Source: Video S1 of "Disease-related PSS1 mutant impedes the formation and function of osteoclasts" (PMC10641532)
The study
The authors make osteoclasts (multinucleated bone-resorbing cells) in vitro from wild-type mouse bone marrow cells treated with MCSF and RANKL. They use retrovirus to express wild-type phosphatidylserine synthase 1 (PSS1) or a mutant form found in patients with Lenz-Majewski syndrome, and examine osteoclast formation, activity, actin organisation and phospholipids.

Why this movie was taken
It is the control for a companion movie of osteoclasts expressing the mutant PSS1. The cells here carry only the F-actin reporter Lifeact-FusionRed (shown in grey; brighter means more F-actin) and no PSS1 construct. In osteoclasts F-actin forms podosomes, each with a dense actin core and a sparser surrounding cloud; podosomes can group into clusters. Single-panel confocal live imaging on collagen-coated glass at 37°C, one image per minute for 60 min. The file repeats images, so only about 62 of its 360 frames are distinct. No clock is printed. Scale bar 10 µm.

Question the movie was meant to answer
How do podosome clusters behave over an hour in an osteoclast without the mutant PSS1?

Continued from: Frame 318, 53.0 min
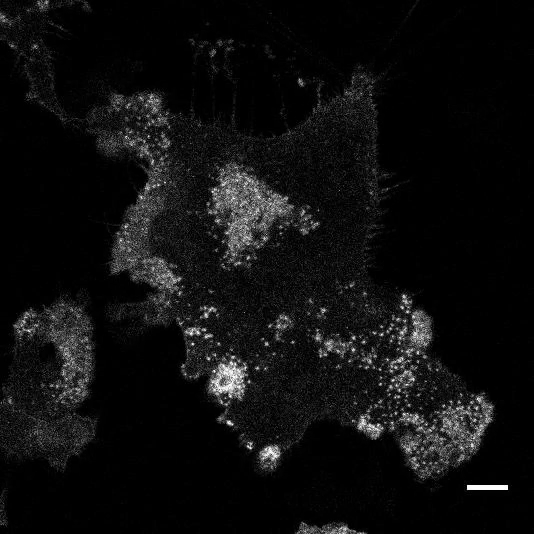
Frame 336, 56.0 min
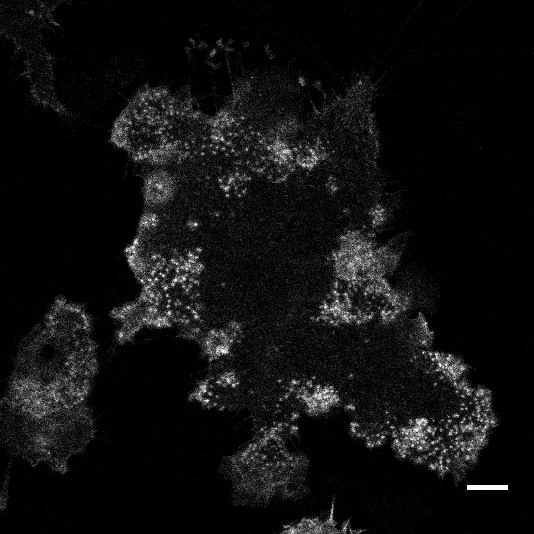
The osteoclast shifts its adhesion outward, leaving a broad actin-poor interior ringed by separate clusters rather than a continuous belt. The large interior island advances toward the upper edge: its rear breaks into cores by 54.0 min, its front reaches the margin, and it then disperses into a band of mostly separate cores. As it arrives, that long-concave edge pushes out a faint, core-poor sheet about 16 µm over its old retraction fibres, probably by lamellipodial actin assembly. This suggests that an arriving podosome front can precede spreading, not only follow it.

On the right flank, new patches grow and join by 56.0 min, dense above and separate below, while thin sheets spread outside. The left-flank cluster likewise enlarges, then resolves into cores.

The lower lobe spreads to about 20 µm wide as its ring-like cluster disperses, so podosomes were not simply holding its tip. The upper-left lobe pulls away from the neighbouring process; any contact was brief.

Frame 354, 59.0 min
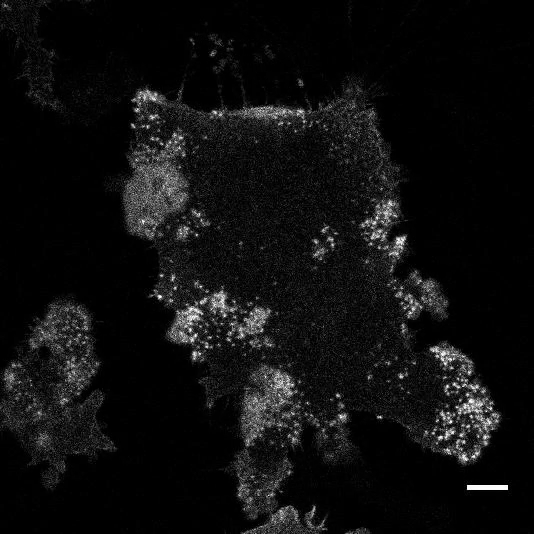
The osteoclast breaks up its older podosome arrays and builds new ones on the left and lower margins, ending the hour with transient clusters and still no continuous belt. On the left, a small patch grows to about 16 by 19 µm, passing through a ring-like stage before filling with dense, even actin as the edge bulges out. Below it, the field of separate cores nearly vanishes and its margin withdraws, while the adjacent cluster becomes dense by 57.0 min, opens into an arc, then spans about 25 µm with dense foci around separate cores. This again fits outward assembly with dissolution behind.

On the right, the inward-moving front shrinks to a few cores. The lower lobe narrows as dense actin fills its base, whereas the right protrusion keeps separate cores gathered at its tip.

The upper podosome band dissolves and the sheet beyond it retracts to a taut, actin-lined edge, re-exposing the retraction fibres. The arriving front may have helped start that spreading, but it did not secure it.

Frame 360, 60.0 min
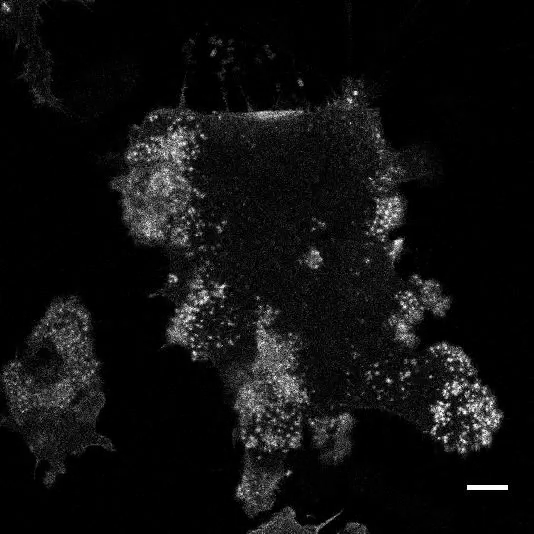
The osteoclast ends the hour still remodelling its adhesion by rapid turnover. From the lower lobe's base, a dense podosome front extends about 10 µm inward within one minute, while the actin behind it resolves into separate cores, again fitting front assembly and cluster ageing. It reaches ground beside the left-waist cluster just as that cluster loses its inner dense focus, so local reuse of released actin is possible but untested.

On the left flank, the dense patch joins the cores above it in a column about 33 µm long, with new cores on its inner side, although the corner lobe withdraws about 5 µm. A compact patch about 5 µm across forms beside the interior remnants, so this front had not simply failed. On the right, a faint core-poor sheet spreads beside older-looking cores.

Overall, without mutant PSS1, this cell's clusters grow, open, advance and dissolve within minutes, forming no lasting ring or belt.

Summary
An osteoclast grips its substrate through podosomes, whose actin cores must be continually assembled and dismantled. In this cell that turnover kept clusters moving, while the whole cell stayed in place and clusters kept covering about a quarter of its area. Clusters lay mostly along margins and protrusions at 0 min, and an interior island was gone within about 2 min. A cluster about 30 µm long formed on nearly bare ground at 11–12 min, and a 55 µm right-flank column built by 15.9 min had fragmented by 19.2 min. From 21 to 24 min a podosome front crossed the interior at about 5 µm/min, helped by a new focus ahead of it. Later fronts separated (31.9 min), faded before fusing (49.0 min) or restarted (51.0 min). A large interior island then reached the upper edge by 56.0 min and dispersed. Edges usually withdrew where podosomes disappeared, although thin sheets spread before, during or after local podosome assembly, and one held its area for several minutes with few podosomes. At 60 min the cell still had separate, changing clusters. Assembly ahead with dissolution behind best explains the movement.

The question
Without mutant PSS1, podosome clusters are highly dynamic: they appear, enlarge, hollow into arcs or short-lived rings, advance, split and dissolve. A given spot usually stays in a cluster for about 3 min, and when it is used again a new cluster typically starts about 9 min after the previous one. The arrangement shows no overlap beyond chance after 4–5 min, then partly returns at 8–10 min. The 20.9, 34.9, 49.0 and 60.0 min frames show different arrangements, and the 20.9–26.9 and 34.9–37.9 min intervals show complete cluster cycles. No lasting ring or belt forms. By contrast, the mutant-PSS1 cell in the companion movie keeps one large interior cluster in nearly the same place for the hour. The movie answers clearly for this cell, but only partly for osteoclasts in general: neighbours are incomplete, and one cell per condition on collagen-coated glass cannot give the variation or prove that the mutant causes the difference. One-minute sampling does not follow individual cores.

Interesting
1. Clear podosome fronts advance at roughly 3–5 µm/min and avoid ground they have just left. At equal distance from a cluster, ground vacated within 3 min is about four times less likely to gain podosomes in the next minute than older empty ground. With the 8–9 min return, this suggests an excitable or oscillating system with a refractory phase. In dendritic cells, podosomes oscillate every 5–8 min, and waves are attributed to actin-monomer diffusion (PMC10202956). I am confident of the fronts and the delay, not of the cause. Faster imaging with photoactivated actin and local Arp2/3 or myosin inhibition could separate recruitment, actin reuse and contraction.

2. New clusters often begin dense and even, then resolve into separate cores; core contrast rises with age even at matched brightness. This may mean cores spacing out or cloud actin thinning. Confidence in the trend is fairly high, but lower for its cause, because renewal mixes ages and focus could contribute. Super-resolution imaging with core (cortactin) and cloud (vinculin) markers would test it.

3. Actin-containing dots beyond the upper edge stay almost fixed for the hour, shifting by only about 0.4 µm, some joined to the cell by fibres, while podosomes turn over in minutes. They may be stable adhesion remnants or migrasome-like structures. I am confident they persist, but unsure what they are. FRAP, a membrane dye and integrin β3 and tetraspanin-4 labelling could identify them.

